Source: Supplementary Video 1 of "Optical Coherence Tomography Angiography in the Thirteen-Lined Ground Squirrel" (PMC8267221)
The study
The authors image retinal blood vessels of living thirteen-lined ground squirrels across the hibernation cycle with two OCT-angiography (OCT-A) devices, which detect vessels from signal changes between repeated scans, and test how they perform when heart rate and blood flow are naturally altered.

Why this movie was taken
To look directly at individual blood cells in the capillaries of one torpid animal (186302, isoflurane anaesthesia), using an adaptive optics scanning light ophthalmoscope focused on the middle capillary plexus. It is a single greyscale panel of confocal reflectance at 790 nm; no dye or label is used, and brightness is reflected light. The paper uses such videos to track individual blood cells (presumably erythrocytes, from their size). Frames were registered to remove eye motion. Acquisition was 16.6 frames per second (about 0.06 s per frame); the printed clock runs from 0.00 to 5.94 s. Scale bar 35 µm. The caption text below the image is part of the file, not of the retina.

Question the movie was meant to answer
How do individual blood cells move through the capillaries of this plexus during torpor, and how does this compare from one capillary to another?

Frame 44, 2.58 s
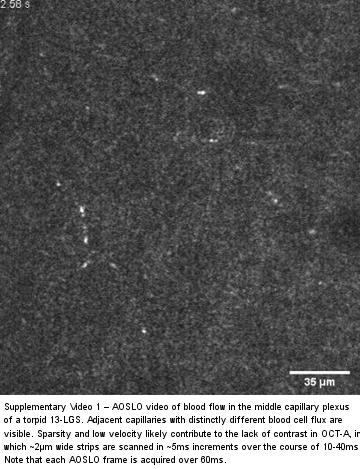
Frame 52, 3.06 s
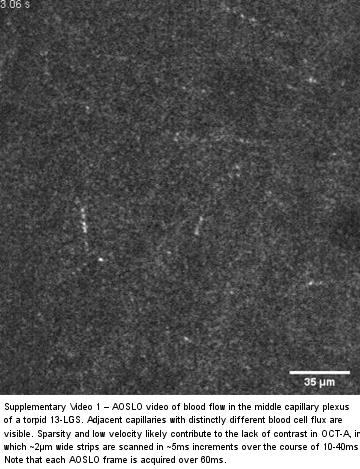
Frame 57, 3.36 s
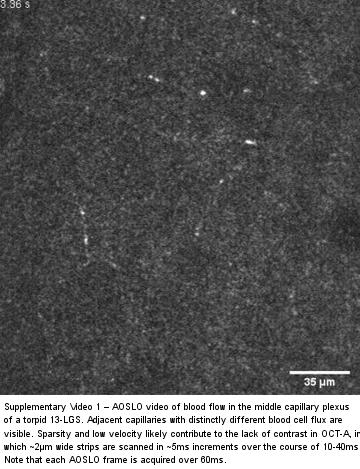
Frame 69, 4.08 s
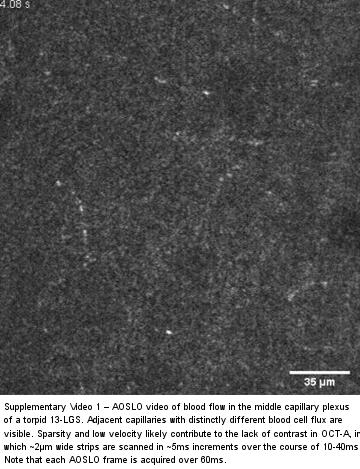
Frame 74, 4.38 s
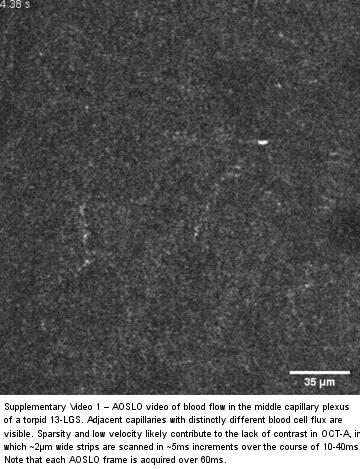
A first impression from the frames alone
Successive cells become bright and elongated at the same spot where the column stops, so the plug may be in view. Seen: cells stand out within a µm or two of the same place near 0.12–0.30, 0.90, 1.80 and 2.58 s. One halts there at 3.3–4.02 s, another waits there as a bright bar at 4.92 s, and a weaker reflector sits there during the second arrest near the end. The halted cell looks compact at 3.36 s and longer by 3.72–3.90 s. Other frames show nothing there, so it is not simply a permanent scatterer. Inference: this may be a narrow point, for example at a pericyte or an endothelial nucleus, where an erythrocyte squeezes and briefly blocks the vessel. Cold erythrocytes may deform less easily. The notes treated a blockage as upstream, downstream or out of view. The alternative is that this is only the site of best focus or orientation.

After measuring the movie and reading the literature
Bright spot in a capillary, probably no plug
In one hibernating ground squirrel's retina, blood cells often look bright at one spot of a capillary where a cell also stopped, but similar bright spots occur elsewhere and two cells passed through without slowing, so the spot is probably easier to image rather than blocked.

What cannot be tested comes first: this file shows neither the capillary wall nor pericytes and has no focus series, so the cause of the bright spot and of the arrests is inference. All counts are from one capillary in one animal.

In this torpid ground squirrel's retina, cells in the upper capillary pass in single file, stop for about 0.8 s, move again and stop once more near the end. The first reader saw cells look bright and long at one spot, where one also stopped, and suggested the plug is in view.

The spot is real. Plotting position against time gives continuous cell tracks, conspicuous at the spot in six groups of frames. It is not the only such place: moving cells peak equally 20-25 µm upstream (median 90 against 89), although the spot has the highest 95th percentile in the vessel. Most vessels look beaded in the standard deviation map.

Of seven tracked passages, one halts at the spot and one lingers. Before the arrests, two passages allow comparison with the cell's own earlier speed, and neither clearly slows: 68 and 68 µm/s, and 35 and 30 µm/s, recovering to 34. In the first arrest all three tracked cells, spread over 57 µm, stop and restart within one or two frames. A single plug would also do that, so this does not locate the cause. In the second arrest the tracked halted cell lies 39 µm downstream and the previous occupant of the spot had moved on. The faint reflector there is a fixed, variable band. Lengthening is measurable, but halted cells elsewhere also change shape, and a moving cell reaches 4.1 µm.

Some measurements favour local drag. The follower moves at 11.7 µm/s in the spot while two cells downstream move at 19 and 23; another cell may be slower than its upstream neighbour (30 against 41; 37.5 against 40); and the gap to the cell ahead widens by up to 3 µm as the halted cell leaves. Against this, the gap to the cell behind ends nearly unchanged and a cell elsewhere looks similarly pinned. I put mild drag at 12% and a blocking narrow point at 9%.

One separate capillary slows in the same frames; the paper plots that plateau in Figure 7E, fitted with a straight line. The link is weak.

Mouse AOSLO has already shown one stuck cell stopping a whole branch reversibly, and labelled retina has shown stalls at pericytes. The site is most likely an imaging effect; the arrest's cause remains open.

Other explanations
1. Narrow point (pericyte or endothelial nucleus) that blocks here; about 9%. For: 1 of 7 passages halts and 1 lingers here. Against: B and E pass without clear slowing, the second arrest has no tracked cell here, and shape changes occur in cells halted elsewhere.

2. Mild local drag, without causing the arrest; about 12%. For: G, the E-F difference, and the small widening of the H-F gap. Against: B is not slowed, the F-G gap ends nearly unchanged, and H looks similarly pinned at s 262 in frames 76-79. This is the strongest rival.

3. Registration, display or repeated-frame artefact producing the arrest; under 1%. Frame differences stay at 10.6-11.7, and 8 other traced segments show no persistence in the arrests (lag-1 correlation -0.18 to 0.19).

4. Permanent scatterer only: rejected as the sole cause, since bright cells enter and leave on continuous tracks. It accounts for the weak reflector at the end.

A shared pressure change could explain the first arrest: the one capillary below slows to 4.5 µm/s in frames 54-67. The correlation is weak (Spearman 0.37; circular-shift fraction 0.08), and the 8 faster segments show no matching stop.

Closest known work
Nearest: PMC8842443 (opened), AOSLO in mouse retina. A single stuck cell halts flow in an entire branch; 9 stalls in 589 euglycemic segments, seconds to minutes, always reperfusing. Same: a reversible stop of a whole capillary. Differs: not torpid, and the stuck cell was identified. What is left as new here is only that a brief stop was seen in one torpid capillary; the plug site itself adds nothing established.

PMC8851476 (opened): red cells stall at pericyte constrictions in glaucomatous mouse retina. The proposed mechanism, with labelled pericytes and measured diameters, both missing here.

PMC6516827 (opened): AOSLO single-cell flow in mouse retina; mentions stuck or stationary cells. No site-specific brightening found in the passages read.

PMC10495839 and PMC12340613 (not opened, seen): capillary stalling in brain. No hibernator study of capillary stalls was found in two searches.

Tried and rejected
- My first statement that B slowed at the spot (61 to 39 µm/s): it rested on two points per bin. Re-fitting over three frames gives 68 before and 68 within; tracked on single bright points, so still rough.
- Centroid speed of G as proof of drag: not decisive, since the F-G gap returns to 53-55 px and H shows similar pinning; kept as evidence against my reading.
- Cell length as evidence of squeezing: not specific.
- Windowed local speed profile: bootstrap ranges are wide in most windows, so it cannot exclude modest drag.
- Whole-kymograph shift: about -6 to 6 µm/s within both arrests, so it detects the visible stop; it hits its upper limit early in the movie and is unreliable in the second capillary before frame 39.
- Coupling of the two slow capillaries: suggestive only (0.08).
- Arrest in 8 other segments: only persistence could be tested, because their cells move too fast to follow frame to frame.

